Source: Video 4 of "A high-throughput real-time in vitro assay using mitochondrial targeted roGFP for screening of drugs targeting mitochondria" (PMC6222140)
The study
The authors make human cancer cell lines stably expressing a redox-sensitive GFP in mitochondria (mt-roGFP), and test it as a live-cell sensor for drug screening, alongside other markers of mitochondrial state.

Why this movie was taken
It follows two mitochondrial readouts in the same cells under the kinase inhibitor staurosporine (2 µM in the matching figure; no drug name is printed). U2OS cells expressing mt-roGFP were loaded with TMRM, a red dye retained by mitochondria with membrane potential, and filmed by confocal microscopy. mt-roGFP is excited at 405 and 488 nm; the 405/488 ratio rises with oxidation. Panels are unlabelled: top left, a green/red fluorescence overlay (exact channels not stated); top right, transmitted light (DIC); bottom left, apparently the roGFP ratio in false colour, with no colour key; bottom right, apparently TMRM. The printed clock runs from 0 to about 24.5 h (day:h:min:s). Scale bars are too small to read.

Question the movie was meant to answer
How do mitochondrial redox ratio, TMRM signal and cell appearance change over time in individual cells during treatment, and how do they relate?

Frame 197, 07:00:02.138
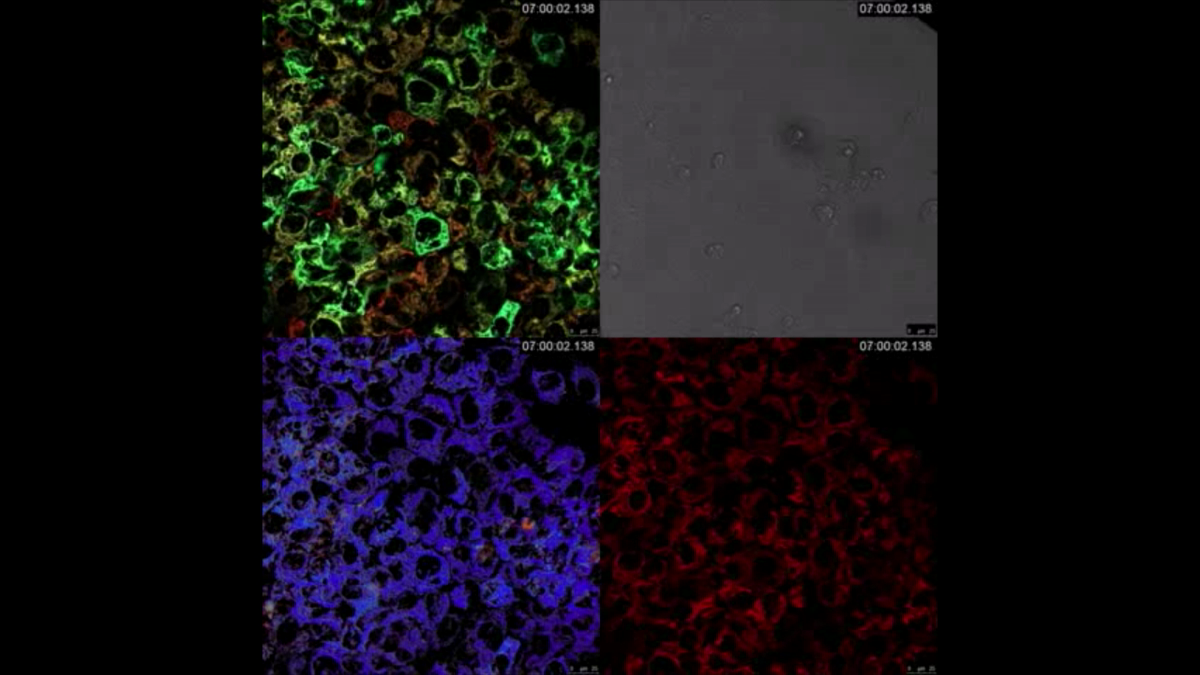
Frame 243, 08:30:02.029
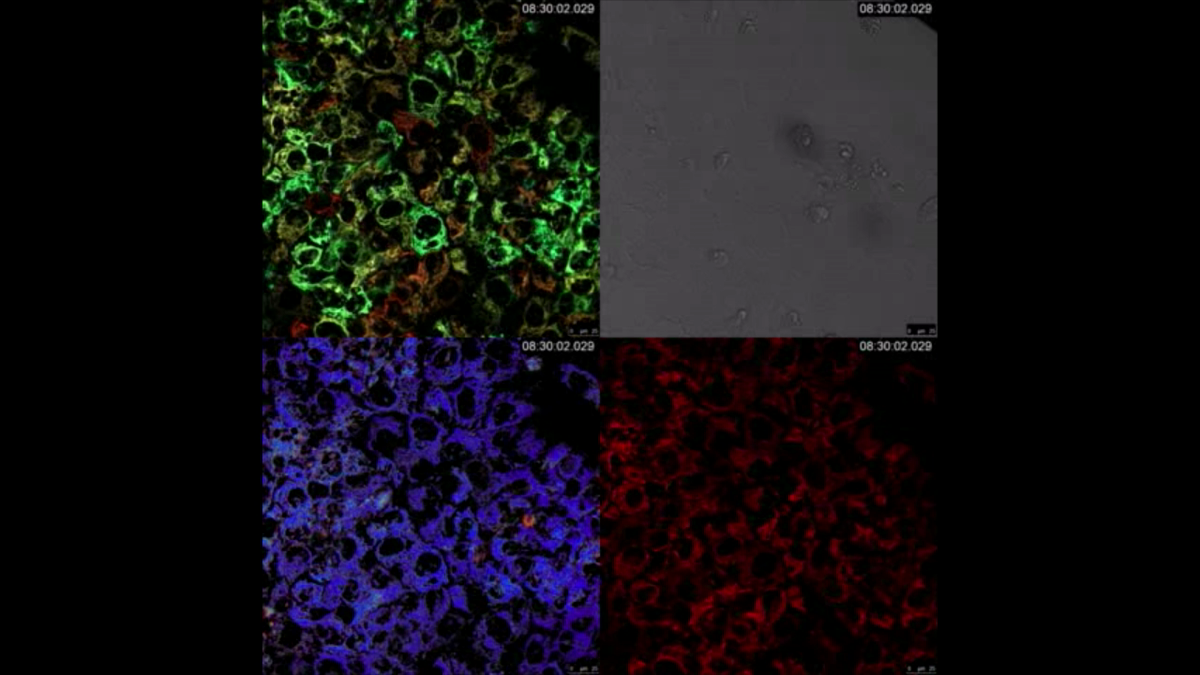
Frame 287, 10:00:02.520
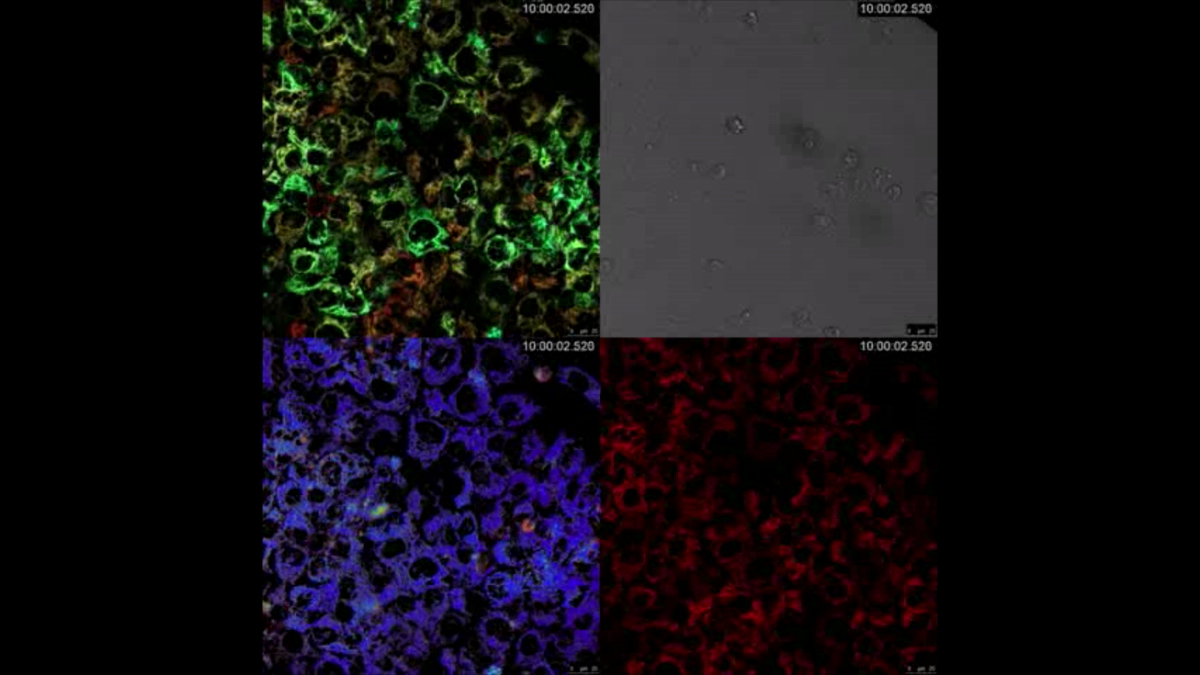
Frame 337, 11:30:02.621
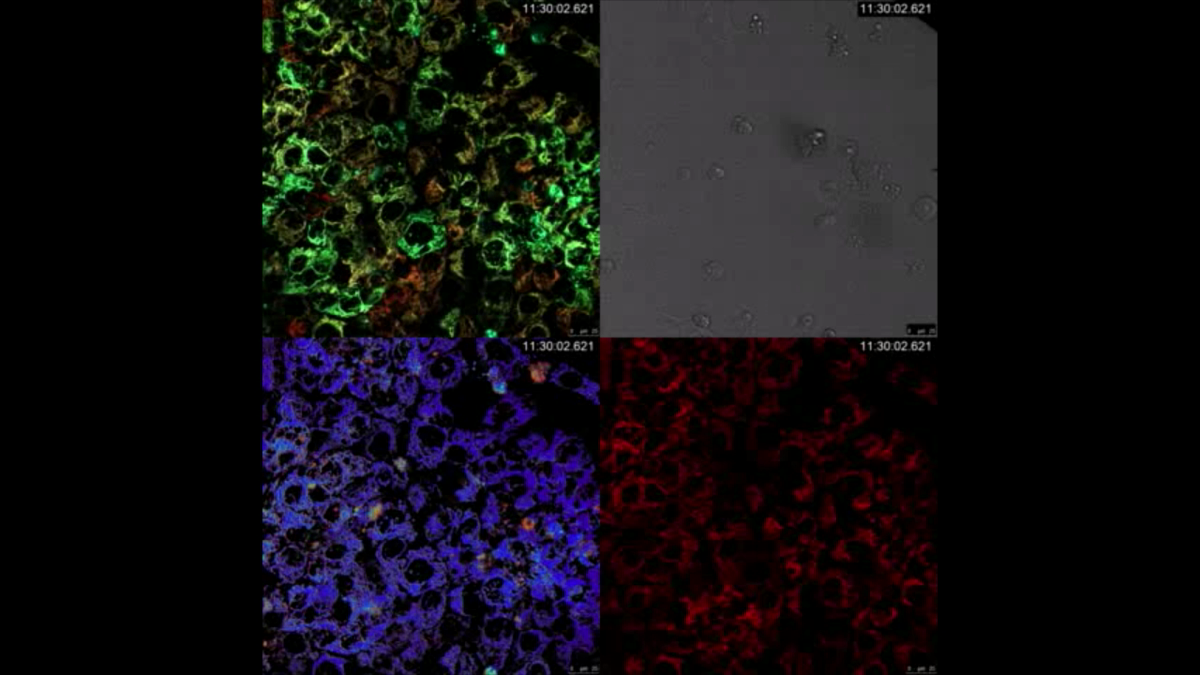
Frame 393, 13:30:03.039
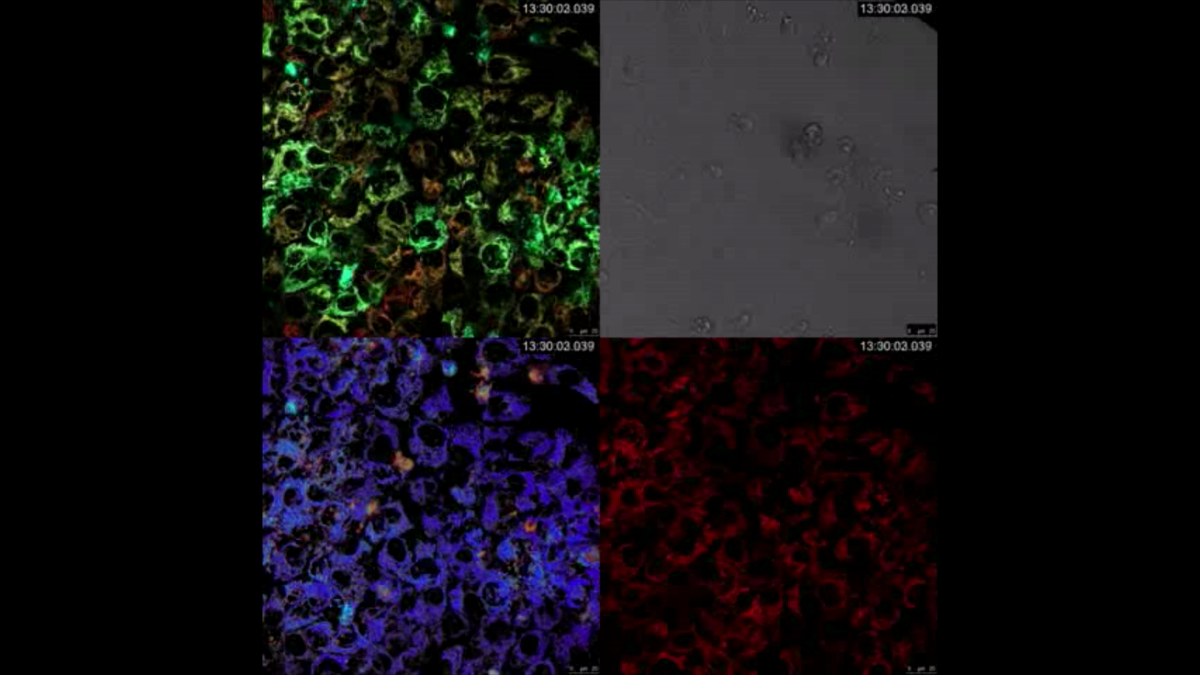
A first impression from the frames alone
Strong mt-roGFP oxidation lags potential loss and contraction by hours, so it may mark a separate late event. Seen: TMRM falls while the ratio stays near baseline. The network then contracts with a slight or moderate shift and becomes strongly shifted only about 2.5-4 h after TMRM loss; the last corner cell takes about 4 h. Known: the NADPH-making transhydrogenase uses the proton gradient, so depolarisation alone could be expected to weaken the thiol supply soon. Inference: either other NADPH sources keep the collapsed matrix reduced for hours, or the late shift is not metabolic exhaustion. It could mark inner- or plasma-membrane permeabilisation that exposes the sensor to oxidising medium (secondary necrosis). In that case the assay reports two stages of death with one sensor. Half-hour sampling and the missing colour key limit this.

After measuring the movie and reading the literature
Mitochondrial oxidation mostly builds gradually after voltage loss
In nine dying cells the mitochondrial redox colour became strongly oxidised 1-4 hours after the voltage dye was lost, usually by a gradual climb that began within an hour, and the source paper already reports the order and suggests late necrosis; whether a membrane ruptures was not tested.

First, what could not be tested: no dye marks membrane rupture, the ratio colours are uncalibrated, and no redox-blind GFP was filmed. The cause of the late shift therefore stays open.

When a cell dies by apoptosis its mitochondria lose their voltage. Does their interior oxidise with that loss, slowly after it, or in a separate later event? The first reader saw strong oxidation hours later and suggested late membrane failure.

I timed nine collapsing cells across 50 real time points. All nine turned strongly oxidised after TMRM loss, by 1-4 h, median 2 h; four of nine fall in the stated 2.5-4 h. The claim that the ratio stays near baseline until then fails in most: with average colour, seven of eight measurable cells start to shift within an hour, and the eighth starts while TMRM is falling. The jump in hue is partly colour mixing. In the same tracks TMRM drops by 71% or more in one interval in seven of nine cells, so steps can be resolved, yet no ratio interval exceeds 31% of range in any of nine.

Some measurements point the other way. Cells H and L pause for 2-2.5 h before a second rise, as a two-stage death would. In the fast camptothecin movie the one measured region first dips in colour after TMRM loss and passes baseline later, although the overlay changes earlier. Cells keeping some TMRM drift a little too, and some collapsed bodies are dim.

With CCCP or valinomycin, mostly spread cells shift strongly within 12-32 minutes, in two of two movies, so a high reading does not need collapse. In slow camptothecin the half-shift comes about 2 h after TMRM loss (51 discs). One cell contracted, kept TMRM for 1.5 h, and shifted only when TMRM went.

I favour a progressive failure of matrix reduction (inference, about 55%), with rupture as a real rival or contributor (about 25%).

The source paper already reports that potential loss precedes redox change, plots it for camptothecin, shows TMRM-low staurosporine cells with a spread of ratios, reports a two-phase rise around Smac release, and suggests secondary necrosis for the second phase. Only the per-cell lag is left, and it sits poorly with 'immediately' and 'abrupt'. In HeLa, staurosporine lowers whole-cell glutathione at 3 h alongside caspase-3 activation, without mitochondrial timing. This corrects wording; it is not a discovery.

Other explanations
1. Secondary necrosis or inner/plasma-membrane permeabilisation as a late event (first reader; also the paper's suggestion). For: strong shift in rounded bodies; shoulders in 2 of 9 cells; the paper's two-phase cisplatin result. Against: no ratio step in 9 of 9 cells; compact sensor signal remains in the bodies; spread uncoupled cells reach similar colours. Decisive test (dye entry) cannot be run. About 25%, possibly as a contributor to the last part.

2. Display or optical artefact: blue-red colour mixing makes a false step in median hue; background may dominate in dim, out-of-focus bodies (A, E, K); green brightens as TMRM goes (D, E). Against: bright I and H shift too. About 12% for the whole shift; likely for its apparent abruptness.

3. Slow roGFP kinetics (authors' warning). Response within minutes in mmc8/9 argues against it as sole cause of hours. About 5%.

4. Contraction triggers the shift. J (1 cell) contracted with TMRM and a low ratio kept for about 1.5 h. About 3%.

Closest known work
Nearest opened: PMC6222140 (source). Same: cells, sensor, movie, the order TMRM then ratio, a two-phase rise and the secondary-necrosis idea. Left as new: only the 1-4 h per-cell lag (9 cells) and its mostly gradual form.

PMC7485172 (opened in passages): HeLa, 1 uM staurosporine; whole-cell glutathione falls and ROS rises at 3 h, together with caspase-3 cleavage. Population measure; no matrix sensor or TMRM timing in the passages read.

Not opened, abstract only: PMC5253725 (real-time separation of apoptosis and necrosis); PMC7835933 (NNT uses membrane potential to link NADH and NADPH).

Nine searches, matching titles and abstracts only, gave no paper timing matrix roGFP against TMRM in single staurosporine cells.

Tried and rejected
Median hue as a ratio measure: false step from colour mixing; replaced by non-blue fraction. Overlay blue/green as a linear ratio: flat near 0.62 from green to red hue, so support only; D's rise in it stops before the hue turns red. Cell A onset: too few baseline pixels. B and H TMRM thresholds are affected by neighbours or gradual loss (B loss taken at its 11 h drop). J's scaled steps are meaningless because its range is tiny. mmc3 uses fixed discs, not tracks. My first version counted A among early-onset cells and did not report the shoulders; both are corrected.

